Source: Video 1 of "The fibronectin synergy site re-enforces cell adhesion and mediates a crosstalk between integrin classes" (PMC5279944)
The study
Fibronectin is an extracellular matrix protein that cells bind through integrins at an RGD motif; a nearby "synergy site" is an additional contact for some integrins (α5β1, αIIbβ3). The authors made mice in which two arginines of the synergy site are changed to alanine, and test what the site does in the animals and in cultured cells.

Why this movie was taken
It is the wild-type substrate condition, paired with a movie of the same cells on synergy-mutant fibronectin. The cells are immortalised mouse kidney fibroblasts lacking their own fibronectin gene (Fn1-KO), starved overnight and placed in chambers coated with plasma fibronectin purified from normal mice (pFNwt, 10 µg/ml). Single panel, greyscale transmitted light, with no fluorescent marker described. One frame every 90 s; the printed clock (apparently h:min:s) runs from 00:00:00 to 03:00:00. A scale bar is drawn but its length is not given.

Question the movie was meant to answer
How do the shape and contact with the substrate of fibroblasts change over time on wild-type fibronectin, for comparison with the mutant form?

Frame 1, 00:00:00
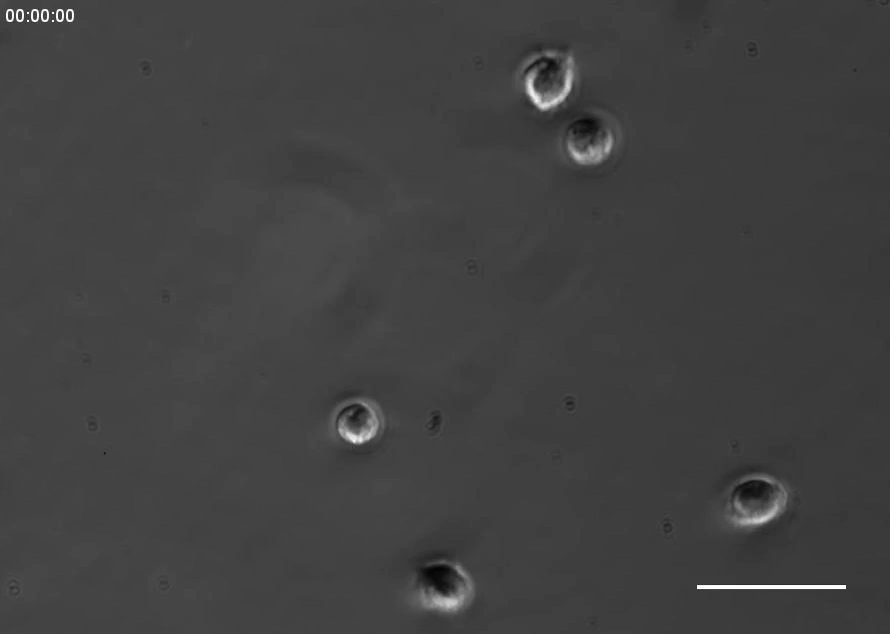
These mouse kidney fibroblasts cannot make fibronectin, so the adsorbed wild-type plasma fibronectin is the main adhesive ligand they meet, and overnight starvation should limit other stimuli. From other work, fibroblast integrins, chiefly α5β1 and αv-class, bind the RGD motif. α5β1 also contacts the synergy site, which strengthens the bond, particularly under load. Bound integrins cluster, recruit talin and kindlin and couple to actin; signalling through FAK, Src and Rac then drives Arp2/3-dependent protrusion, while myosin II pulls on the adhesions and reinforces them. A cell in suspension is kept round by cortical tension, so flattening shows that adhesion and actin polymerisation are overcoming that tension. With the synergy site intact, this movie sets the reference rate and extent of spreading for the mutant.

At time zero the fibroblasts have barely begun, if at all. All five are compact and tall enough to refract strongly, with bright rims and no flat lamella around them. Two are nearly spherical; the uppermost is slightly pointed and another is oval, which may mean early local attachment or just uneven cortical contraction. The upper two lie close together without a clear junction. Whether integrins have already engaged cannot be seen without a label.

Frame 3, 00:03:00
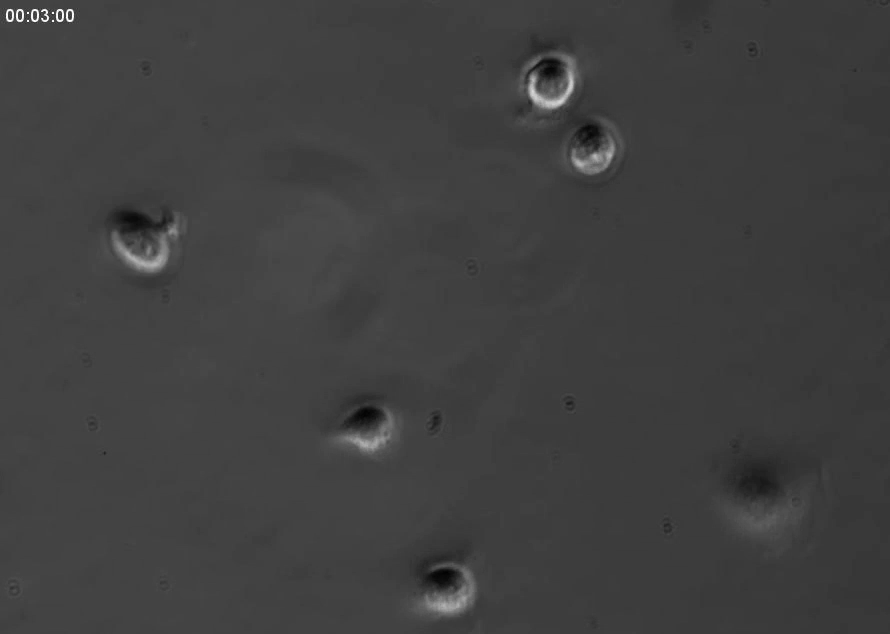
The fibroblasts have begun to spread, each on its own schedule. The oval cell is fastest: within 90 s its refractile rim gave way to a broad, low-contrast skirt, which then widened around a dim central body. It has probably engaged enough integrins to trigger Arp2/3-driven lamellipodial growth against the cortex, although some blur could come from the cell lying at a different height. Most of the other fibroblasts keep sharp bright rims, so a general focus shift is unlikely.

The formerly spherical central cell is polarising instead, drawing out one tapered process that lengthens through the interval, partly because its body shifts away from the tip. The tip has probably gained a local adhesion. The lowest cell has changed little. The upper pair remain tall and round; the uppermost has lost its point, which favours transient cortical deformation over stable attachment there, though a faint fringe now shows at its lower edge.

A sixth cell, with a small knobbly protrusion, appeared only in the last 90 s, probably settling from suspension, so its spreading clock starts later.

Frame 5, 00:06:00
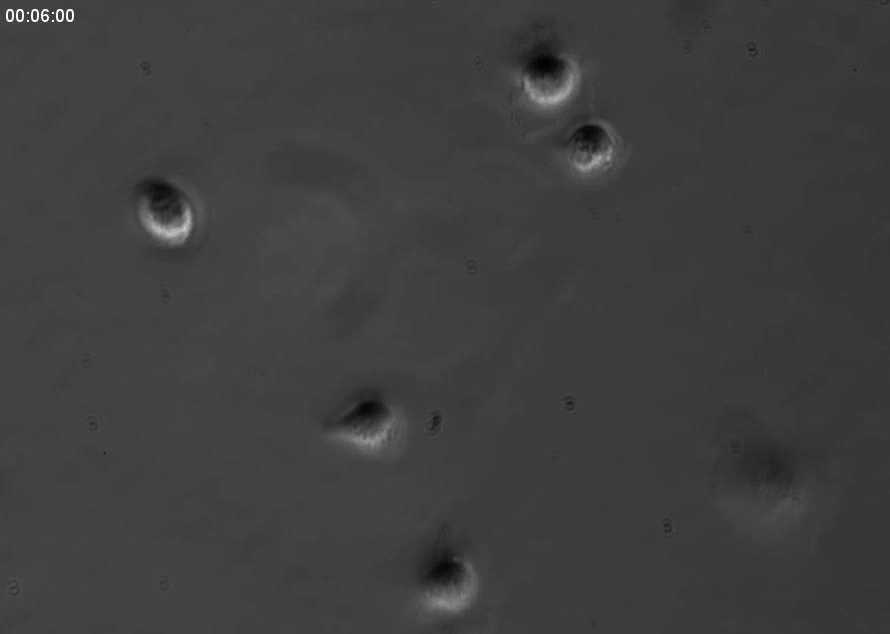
Attachment is turning into spreading in more of the fibroblasts. The late-arriving cell loses its knobbly protrusion as its body shifts toward that side, leaving a smooth oval by six minutes. It may be hauling itself by actomyosin toward an early contact, but a retracting bleb on a cell still drifting would look similar; its tall, bright rim argues against firm spreading yet.

The central cell keeps its tapered process roughly in place, suggesting that the tip is anchored, while a thin fringe widens on the opposite side. Adhesion there is probably now feeding Rac–Arp2/3 protrusion. The uppermost and lowest cells develop faint skirts or short projections and lose part of their sharp rims, consistent with early flattening; the uppermost cell's neighbour changes less, though a faint projection appears at its side.

The leading spreader grows fainter and broader still, supporting continued thinning, although height-related blur remains possible. Such staggered starts on the same ligand probably reflect when each cell landed and engaged its integrins.

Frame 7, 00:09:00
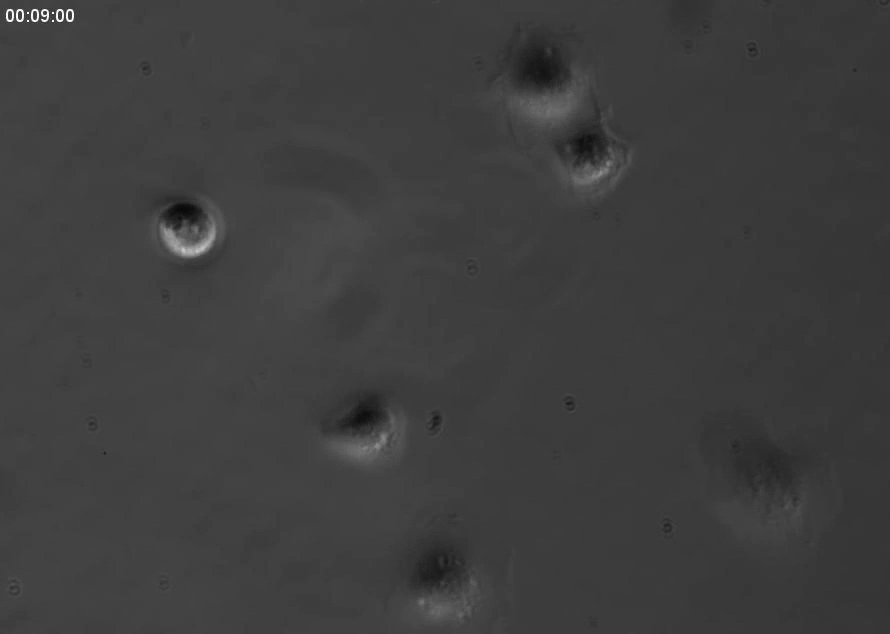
Most of the fibroblasts have passed from first attachment to active flattening. The uppermost and lowest cells lose most of their bright rims within three minutes as low skirts widen around them, and granules now show in the lowest cell's body, as expected when a tall cell thins. Integrin signalling is probably driving Arp2/3-dependent protrusion faster than cortical tension can round the cell up.

The uppermost cell's neighbour has caught up, with pointed corners joined by inward-curving edges. This suggests that a few adhesions hold the corners while actomyosin pulls the membrane between them taut. The pair's margins now nearly meet, but a junction cannot be confirmed. The central cell keeps its process tip in place while the taper broadens, so adhesion is probably extending along that side.

The late arrival instead becomes almost spherical and keeps shifting, still brightly rimmed. That weakens the earlier idea of hauling toward a firm contact and favours a loosely held cell with a contractile cortex. The leading spreader changes little beyond further thinning.

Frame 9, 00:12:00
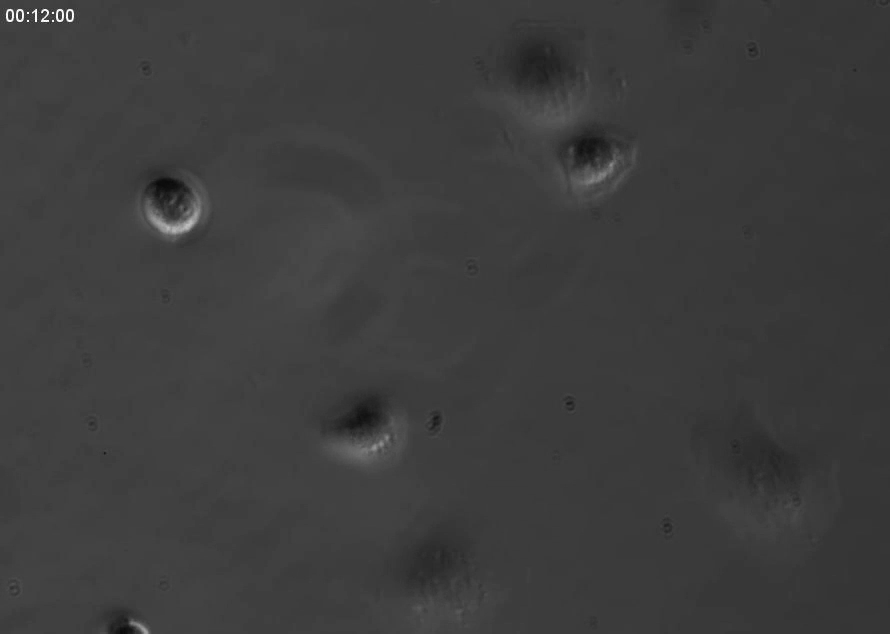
Adhesion-driven flattening is now fast in two more fibroblasts. The lowest cell loses most of its remaining height contrast within 90 s and continues to thin, coming to resemble the leading spreader. The uppermost cell extends a thin, sharply edged sheet around the side away from its neighbour and down its flanks, then most of that edge fades as the cell broadens, perhaps ruffles settling or withdrawing. Both show fine streaks in the thinned region, possibly membrane folds or actin bundles. Arp2/3-driven protrusion is probably outpacing cortical contraction.

The uppermost cell's neighbour keeps a tall body but remodels its margin: its upper point disappears while a skirt persists below and to the side, so early contacts are probably turning over. The central cell barely changes, so an anchored process does not guarantee rapid spreading.

The late arrival moves about half its diameter while staying round, although the attached cells move little. Its changing interior pattern fits rolling or drifting on weak contacts. A seventh, rounded cell appears at the field's edge.

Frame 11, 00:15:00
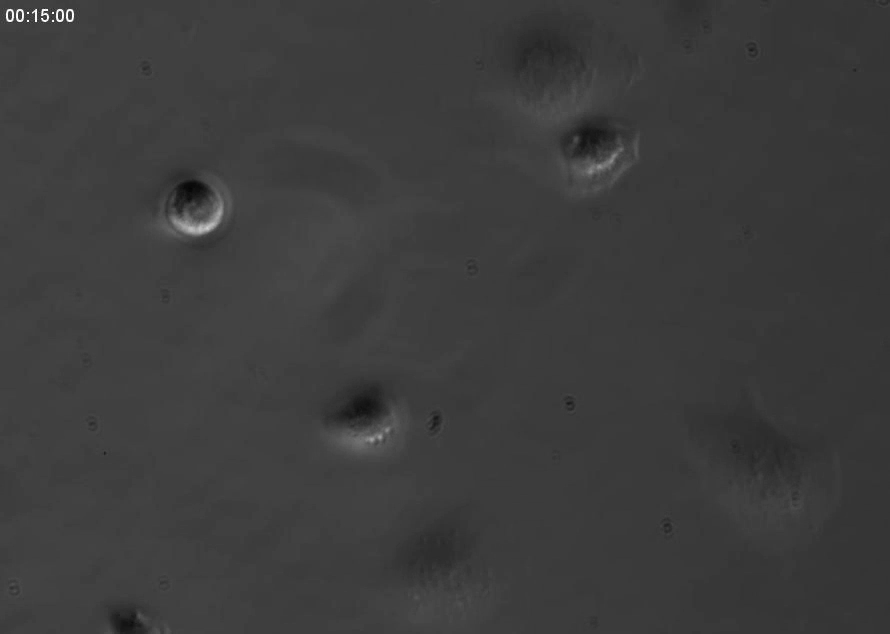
Spreading now proceeds through cycling protrusions and new anchorage. The uppermost cell shows a sharp curved edge on its outer side at 13:30 that has gone 90 s later, while streaked, thin membrane shows on the opposite flank. This supports the earlier ruffle idea: Arp2/3-driven sheets that fail to gain adhesions probably fold back. Its neighbour loses some of its bright rim as a low skirt with angular corners persists, so adhesions probably hold the corners against myosin tension. The leading spreader likewise shows an inward-curved margin beside a pointed corner.

The seventh cell loses its bright rim by 13:30 and then looks granular with a faint fringe, so it is probably flattening quickly, although the field edge cuts it off.

The late arrival still moves but slows, and a faint fringe appears on its trailing side. This could be a first tether, but its round body shows that cortical tension still dominates. The central cell again barely changes.

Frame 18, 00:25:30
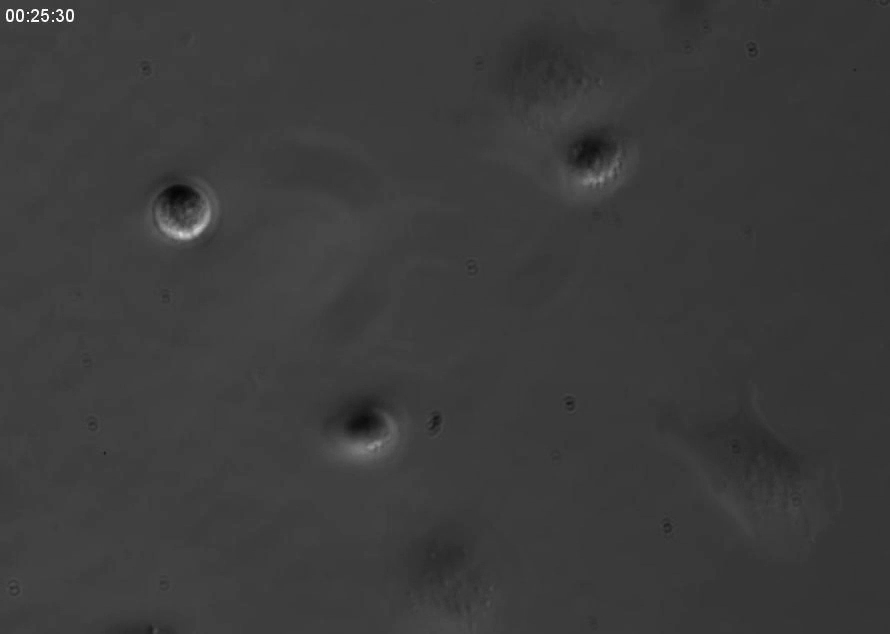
The leading spreader is moving from isotropic flattening to a polarised fibroblast shape. Its broad skirt becomes an elongated sheet, with one end drawn to a point and the other kept broad, joined by a long inward-curving side. Adhesions probably hold the ends while actomyosin pulls the margin between them taut; in other fibroblasts, Rho-driven contractility and adhesion maturation bring about this shift after the early Rac-driven phase.

The uppermost cell's neighbour gradually loses its angular side skirt and becomes more compact, so the adhesions inferred at those corners were probably short-lived. The central cell's taper softens as its body stays tall, again showing that early anchorage need not lead to rapid spreading.

The late arrival drifts much more slowly but stays round. A small bump appears at its side, another later at its lower edge, and both are gone by 25:30. These may be blebs or failed contacts, so the fringe noted earlier was not a lasting start to spreading.

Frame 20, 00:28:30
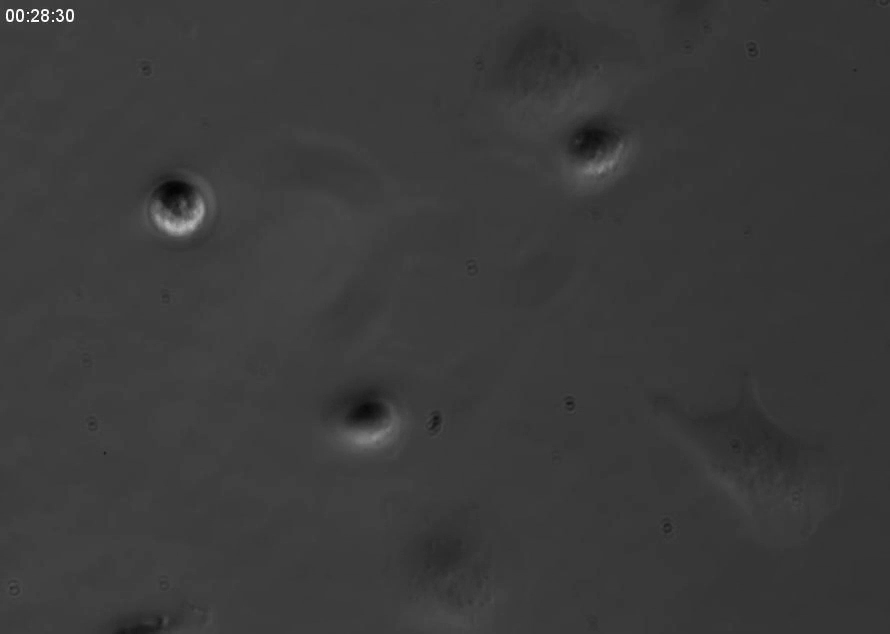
The leading spreader is refining its polarised shape. Its two pointed corners now stand out more, and the margin between them curves inward more clearly, while the opposite end stays broad and rounded. Adhesions probably anchor the corners as myosin II tensions actin along the free edge. In other fibroblasts, such loaded sites are where the α5β1–synergy contact helps bonds hold, but this movie cannot show adhesion strength directly.

The cell at the field's edge shows more of its body and a faint thin fringe, largely because the whole field shifts and exposes it. Its fringe does reach wider than at 00:15:00, when the field sat in nearly the same position, so it has probably kept spreading.

The central cell and the uppermost cell's neighbour remain tall, with no new stable process. The cells shift together while dust on the optics stays put, so this is stage movement rather than coordinated migration; their loss of fine surface detail may reflect a small focus change. The late arrival stays spherical and moves little; its interior pattern changes without any lasting skirt, so cortical tension still dominates there.

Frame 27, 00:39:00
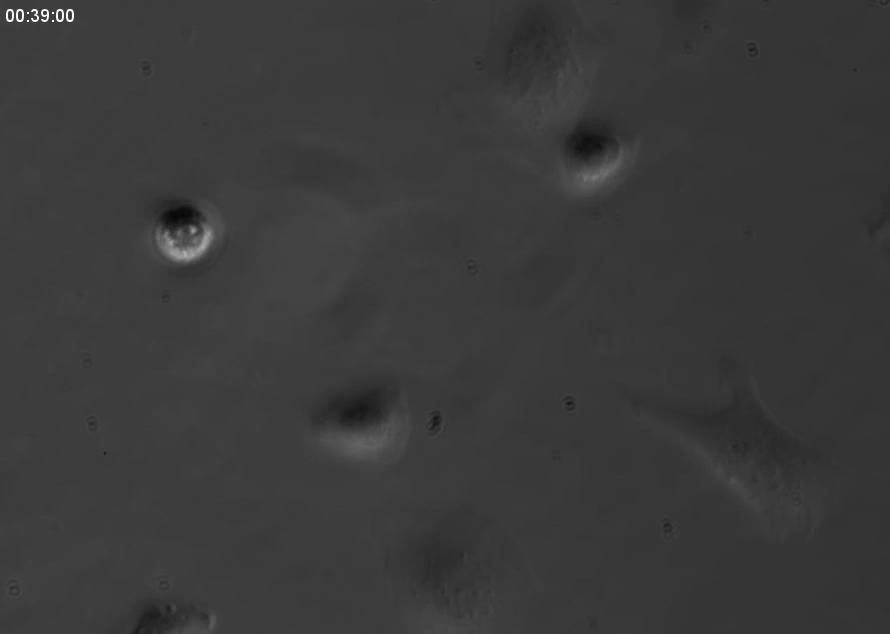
The central fibroblast, stalled since its early anchorage, is finally flattening. Its bright rim fades gradually over ten minutes while a thin skirt widens on both sides of the darker body, far slower than the lowest cell's abrupt collapse in height. Its adhesions have probably built up enough integrin–Rac signalling for Arp2/3-driven protrusion to overcome cortical tension. Its delay was therefore a slow start rather than a failure to spread.

The leading spreader has gone further into polarisation. Its pointed end advances outward as the broad end narrows and the sides draw in, suggesting protrusion at one tip balanced by myosin II contraction elsewhere. The uppermost cell also becomes narrower and more elongated, with streaks that could be actin bundles or membrane folds. The cell at the field's edge brings more of its granular body into view, so it is probably advancing.

The uppermost cell's neighbour stays tall. The late arrival remains spherical and jitters back and forth with a net drift, as expected of a cell still lacking firm adhesion.

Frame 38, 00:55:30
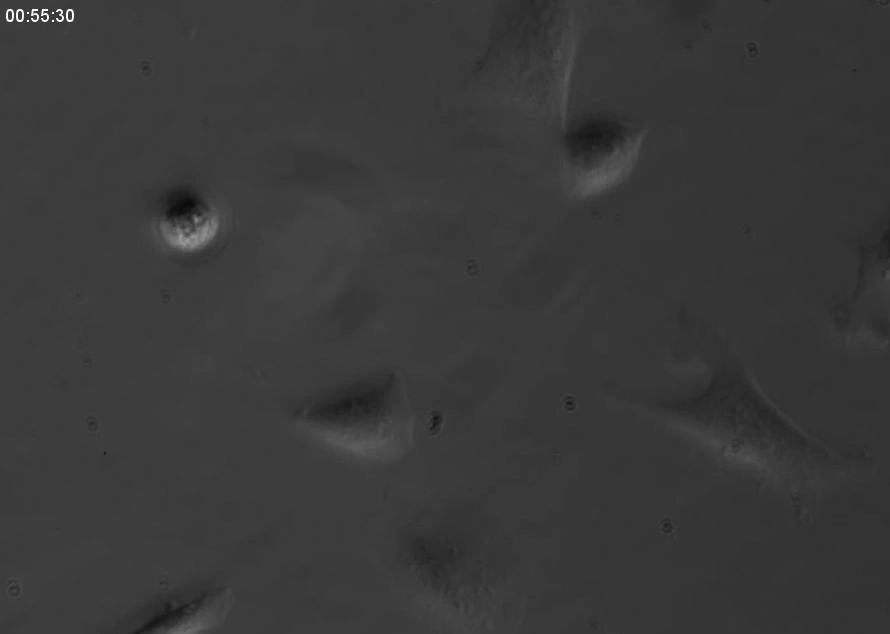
The slower fibroblasts are now joining the leaders in anchored, tensioned shapes. The central cell draws its rounded flank into a sharp tip by 52:30 and ends nearly triangular, with an inward-curving edge between two corners on the opposite side. Adhesions probably hold these points while myosin II tensions actin between them. The uppermost cell's neighbour, long stalled, loses roundness and gains a lasting pointed corner, so its earlier failed contacts only delayed spreading.

From 49:30 the uppermost cell develops a straight, taut margin reaching that neighbour. A contact is plausible, but a junction cannot be confirmed. The leading spreader extends its thin process, forms a curved edge between two projections and tapers its broad end into a new arm, consistent with local protrusion alongside contraction. The cell cut off by the field edge also elongates, and an already flattened cell enters from the opposite edge.

The late arrival remains spherical, moving only slightly. A bright interior spot holds its place from 45:00, suggesting less rolling, perhaps through weak tethering.

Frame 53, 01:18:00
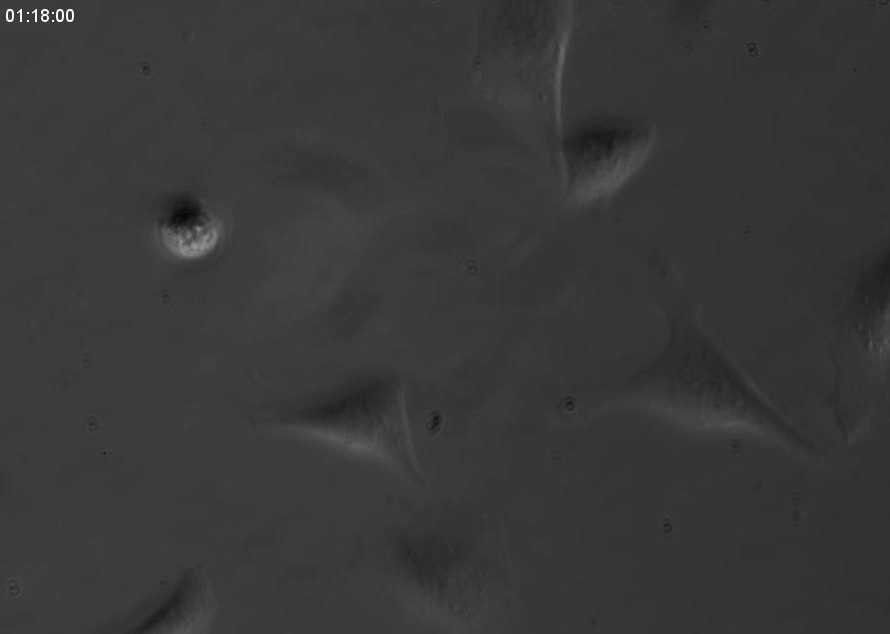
The leading fibroblast has passed from spreading to migration. A thin sheet fills the notch between its two front projections by about 01:06, then the margin curves inward again by 01:15, leaving a longer upper process. Meanwhile its body moves toward that side and its opposite tail shortens. The stage's back-and-forth shifts nearly cancel over this interval, so the cell itself has moved. Rac–Arp2/3 protrusion probably explores new fibronectin, adhesions hold the projecting corners, and myosin II draws in the unsupported edge and helps release the rear.

The central cell lengthens its tapered tip and pulls out a sharp corner on the opposite side, with a taut edge above it, so its late start has not prevented strong polarisation. The uppermost cell's neighbour flattens into a wedge, and the taut margin now runs along its side, making contact more plausible.

The cell entering from the field's edge withdraws one lobe, then extends a thin sheet toward the leader's tail. The late arrival remains spherical, with no lasting skirt.

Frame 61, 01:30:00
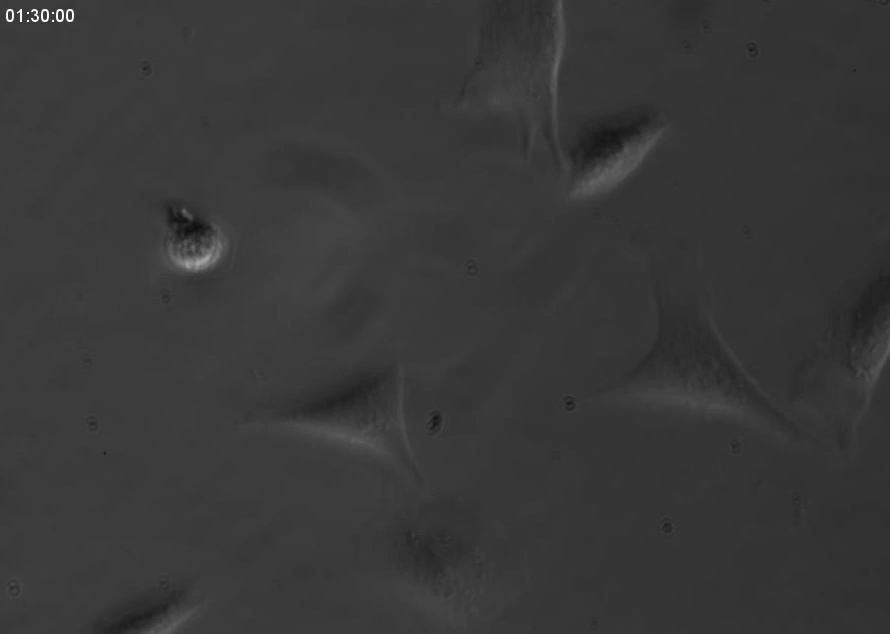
The late-arriving fibroblast is breaking its long roundness: from 01:22:30 a knobbly protrusion emerges on one side and persists, lengthening to a point by 01:30 as the body shifts slightly the opposite way. This outlasts its earlier bumps, so a polarised actin protrusion now seems likelier than a single transient bleb. Its tip may be probing for adhesion, but the body stays tall and no flat skirt forms, so cortical tension still dominates. Repeated blebbing at one site could look similar.

The anchored fibroblasts keep remodelling. The leader broadens its upper front process from a narrow neck into a wide column, mainly by adding thin membrane on the side away from the notch, while the notch margin stays curved inward throughout. Protrusion is probably gaining ground at the front as myosin II keeps the unanchored edge taut. The edge cell's thin sheet reaches the tip of the leader's tail by about 01:27, though overlap cannot be excluded, and the tail shortens a little further. The uppermost cell splits its lower margin into two projections, probably held by separate adhesions, while its neighbour narrows into a spindle. The central cell keeps its tapered tip and taut edge, suggesting stable adhesions balance myosin II pull.

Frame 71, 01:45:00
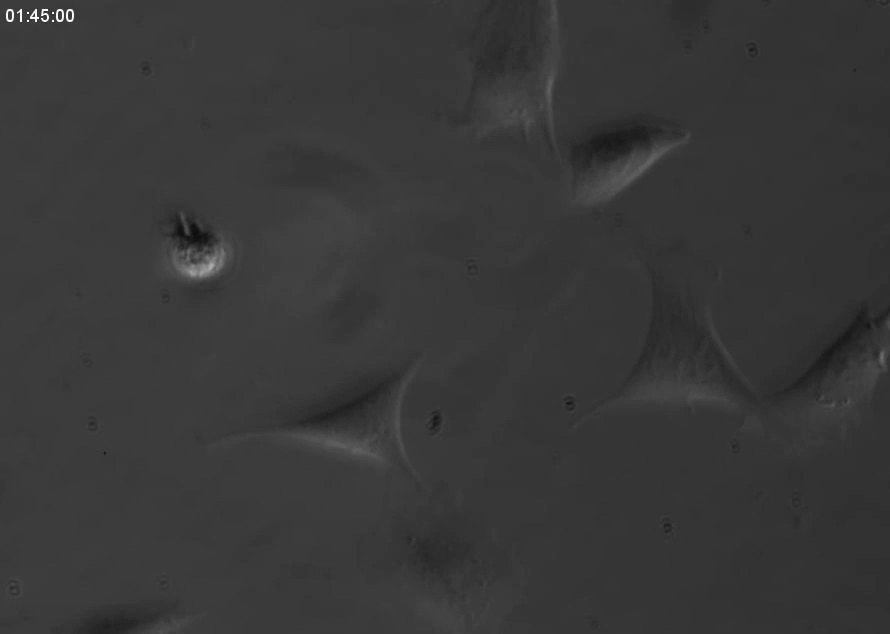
The anchored fibroblasts are lengthening and tightening, so spread cells on wild-type fibronectin keep reshaping well after flattening. The central cell extends its tapered tip into a long, thin process, mostly after 01:36, while its upper opposite corner sharpens outward and the edge between its corners bows further inward. Protrusion probably wins new adhesions at the tips as myosin II pulls on the unanchored margin, loading the integrin bonds.

The leader's tail shortens again and its lower front projection lengthens, consistent with rear release during migration. The cell at the field's edge pushes its body in and narrows toward that tail; by 01:45 their tips appear to touch, though overlap cannot be excluded. The uppermost cell draws in its two lower projections, so those adhesions were temporary, while its neighbour advances its outer tip and broadens.

The late arrival's protrusion sharpens into a straight spike while its body edges away. This persistence argues further against a bleb, but without a flat skirt firm adhesion remains unproven.

